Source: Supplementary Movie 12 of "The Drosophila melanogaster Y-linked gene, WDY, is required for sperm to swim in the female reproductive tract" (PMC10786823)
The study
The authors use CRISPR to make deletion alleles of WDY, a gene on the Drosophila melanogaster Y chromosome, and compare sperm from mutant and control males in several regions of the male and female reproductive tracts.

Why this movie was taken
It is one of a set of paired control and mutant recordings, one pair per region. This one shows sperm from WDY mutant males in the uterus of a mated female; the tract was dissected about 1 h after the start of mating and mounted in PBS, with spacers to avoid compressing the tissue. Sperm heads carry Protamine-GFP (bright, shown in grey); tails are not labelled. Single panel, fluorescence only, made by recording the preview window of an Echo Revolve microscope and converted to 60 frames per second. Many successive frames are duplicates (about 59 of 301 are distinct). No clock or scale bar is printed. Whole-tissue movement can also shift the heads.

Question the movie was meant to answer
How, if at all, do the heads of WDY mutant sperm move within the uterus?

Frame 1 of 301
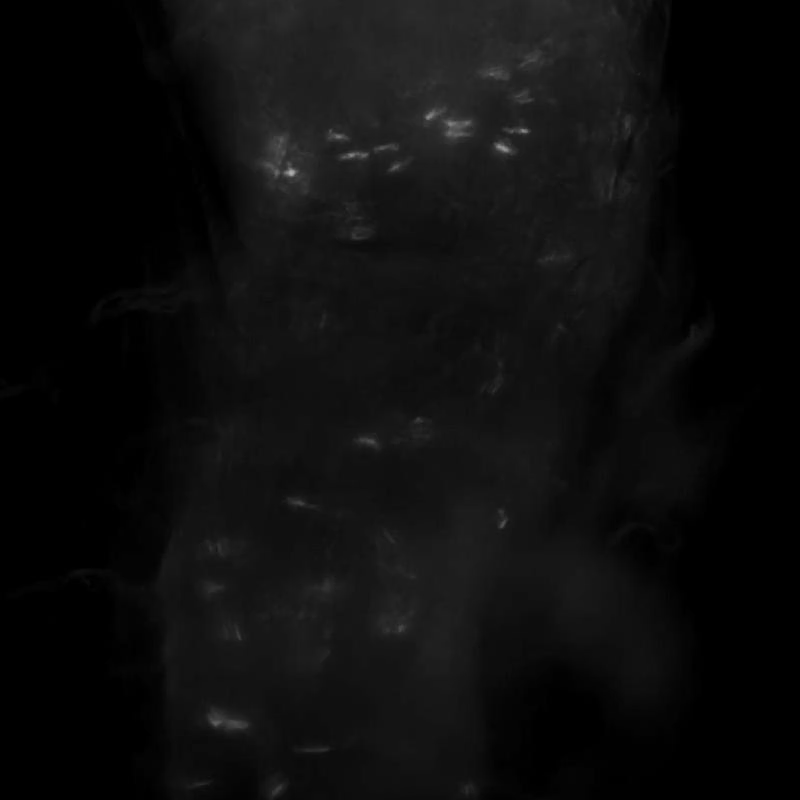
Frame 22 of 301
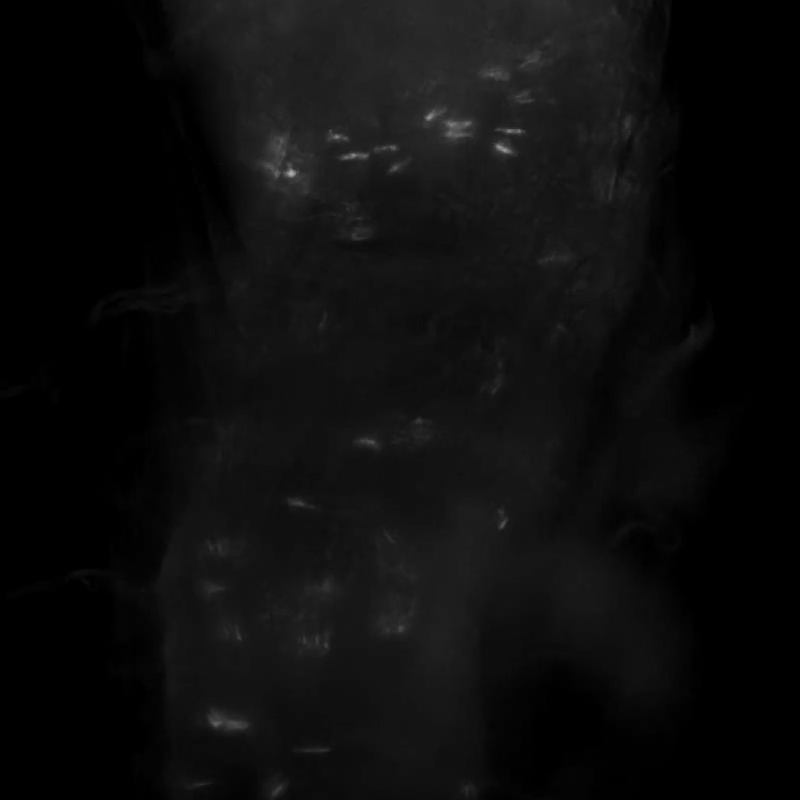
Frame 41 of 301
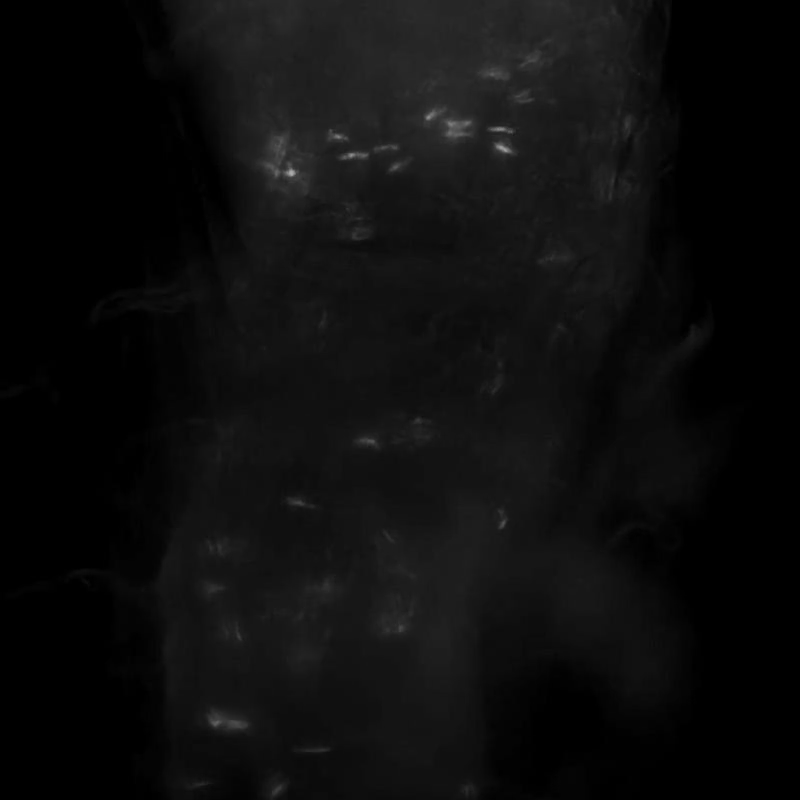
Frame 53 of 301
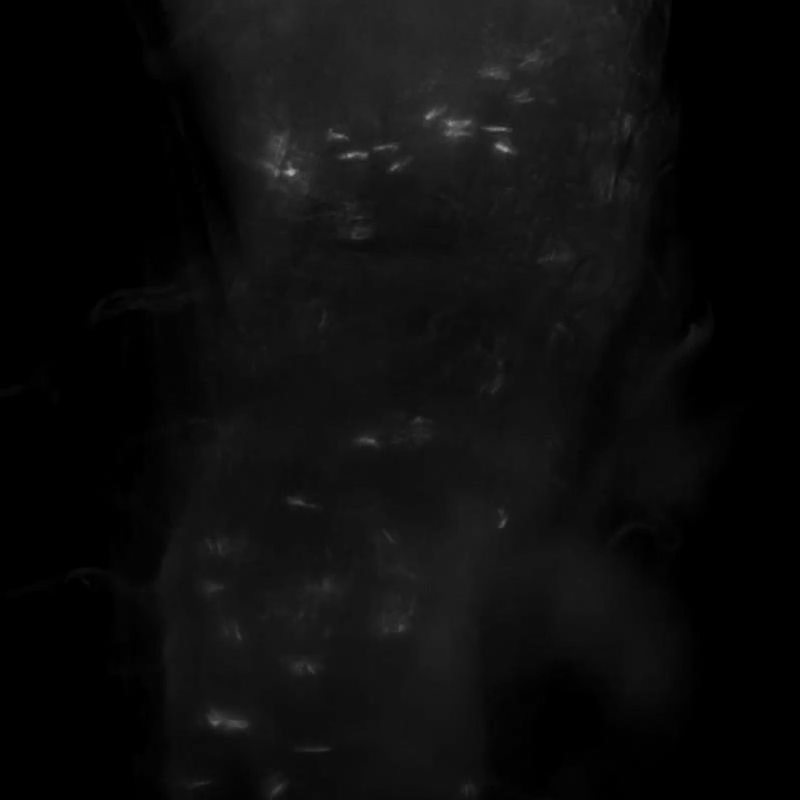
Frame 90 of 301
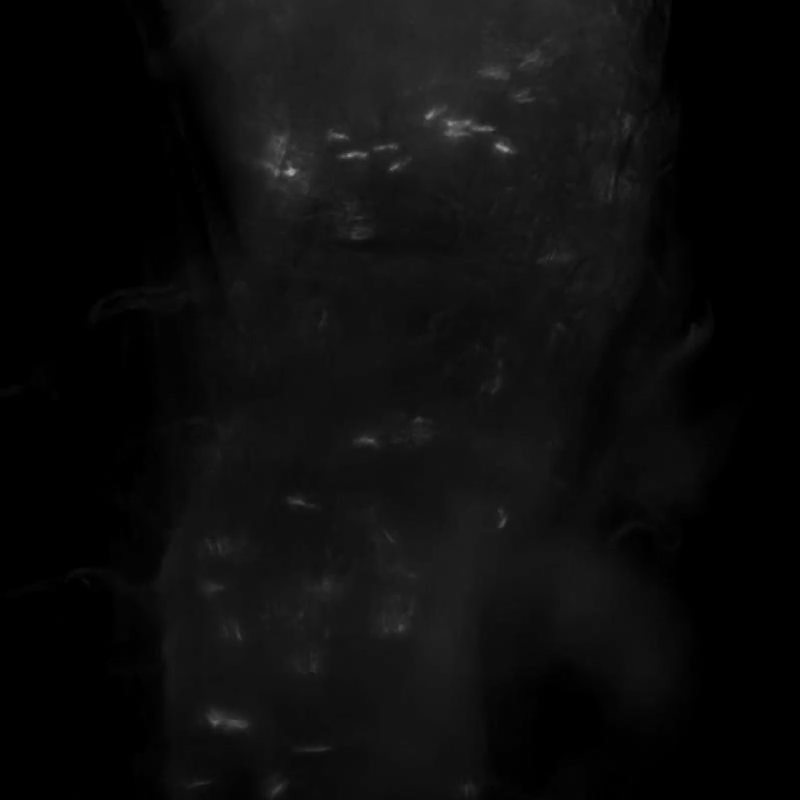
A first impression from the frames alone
One WDY mutant sperm glides steadily in one direction past fixed neighbours. Seen: the head slides along its own axis for just under four head lengths without pausing or reversing. It merges optically with the pair, emerges and leaves the pair in place. It shows no side-to-side wobble at the available sampling. Inference: this looks like towing along a set path at nearly constant speed, not a head shaken by a beating tail. It suggests that a WDY mutant axoneme can still produce sustained force, perhaps a slow residual form of motility. The alternative is passive reeling by an entangled active tail. Established: Drosophila sperm in the female tract mostly move tail first, which would fit a towed head.

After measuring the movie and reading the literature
One mutant sperm still glides in the uterus
In one movie of nearly motionless sperm from males lacking the Y-chromosome gene WDY, one sperm head glides steadily for about four head lengths; the authors had already tracked this same head and plotted one or two moving sperm in about three of five mutant uteri.

What could not be tested comes first. Tails are unlabelled, the preview refreshed only about ten times a second, and there is no second WDY uterus movie. So neither the source of the force nor repetition can be settled here.

What is seen is clear. Most heads in this uterus are still, but one, in one movie, slides along its own axis from beside a bright slanted head, through a close parallel pair, and out the other side. It covers about 113 px, roughly four head lengths, at 0.38 px per frame, with 25 of 25 fifth-of-a-second steps forward. Length stays constant and the kymograph is one unbroken band, so it is one head. Three of three measured neighbours shift by about 2 px or less, and the field drifts by a quarter pixel until the last frames. Speed is not strictly constant (0.29-0.47 px per frame), and front and rear part from a common line late in the run.

The first reader inferred towing by a slow residual motility. Missing wobble cannot support that at this sampling. Own-tail propulsion is my leading inference, about 60%: WDY tails beat at about half the control rate and WDY heads swim in the testis. Sperm in the uterus generally move tail first. Being reeled in by another tail remains possible, about 30%. Speed does not favour 'slow': about 7 um/s by the figure's bar, above the 90th percentile of all control uterus tracks and mid-range among the fastest (approximate tracking).

In the same tracking, 3 of 70 tracks here exceed 0.15 px per frame, against 269 of 772 in the control uterus and 144 of 440 in the PRY uterus. WDY testis shows some travel. In the WDY ejaculatory duct the tracker also flagged motion, but its longest tracks lie in an adjoining tube; the five separate heads in the duct stay put in the frames viewed.

The paper already contains this event. Figure 3j is this field turned 90 degrees, with a cyan track on this same head, about 10 movie px in half a second. Figure 3ji plots '1-2 sperm moving' for about three of five WDY uteri. A reviewer said swimming was small, not lacking, and the authors wrote 'diminished swimming', although text and caption still say motionless and do not swim. Kottgen and colleagues reported slowed uterine swimming in amo mutants.

What remains new is only the speed and full path of one head. Real, already tracked by the authors, and low in interest.

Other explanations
(1) Passive reeling by an entangled beating tail, about 30%: for, many unlabelled tails beat in place and the speed is not low; against, 3 of 3 measured neighbours do not move with it; cannot be excluded. (2) Local flow or tissue contraction, about 7%: against, fixed nearby heads and drift <=0.25 px to frame 281; a very narrow flow is not excluded. (3) Several heads changing focus, about 1%: against, constant length, nearly constant flux and unbroken kymograph. (4) A wild-type or mislabelled sperm, about 2%: no evidence; the paper plots moving heads in about 3 of 5 WDY uteri.

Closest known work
Nearest: PMC10786823 (source; passages and Fig. 3 opened): the same head tracked for 0.5 s and the class plotted; left as new are only the 5 s path, speed and single-body check. PMC9915733 (preprint; passages opened): WDY heads 'appeared motionless', 'lack of swimming', before rewording. PMC3098850 (Kottgen 2011; passages opened, figures not viewed): dual-labelled sperm move tail first in the uterus; amo mutant sperm that fail storage still swim backwards, at reduced speed; same kind of residual uterine swimming, different gene, tails visible. PMC5765343 (sheepish; passages opened): motile sperm transferred but mostly not stored; different gene, tail parameters rather than head tracks.

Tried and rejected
Drift or contraction (registration and neighbour centroids). Relay of different heads. Absent wobble as evidence for towing: rejected, because about 10 updates per second cannot sample a 5-15 Hz beat. Strictly constant speed: rejected (0.29-0.47 px/frame). The tracker gave a 0.457 moving fraction in WDY ejaculatory duct M10, against the paper's 'motionless'; its six longest tracks all lie at x<=167 in the neighbouring sperm-packed tube, so I did not read it as duct movement, but I did not rerun it with that tube masked. The tracker fragments tracks: it recovers the known mover only for 80 frames (26 px, 0.32 px/frame) and reports 3 of 70 tracks above 0.15 px/frame in this movie against 269 of 772 in control uterus and 144 of 440 in PRY uterus; tracks are not sperm counts.

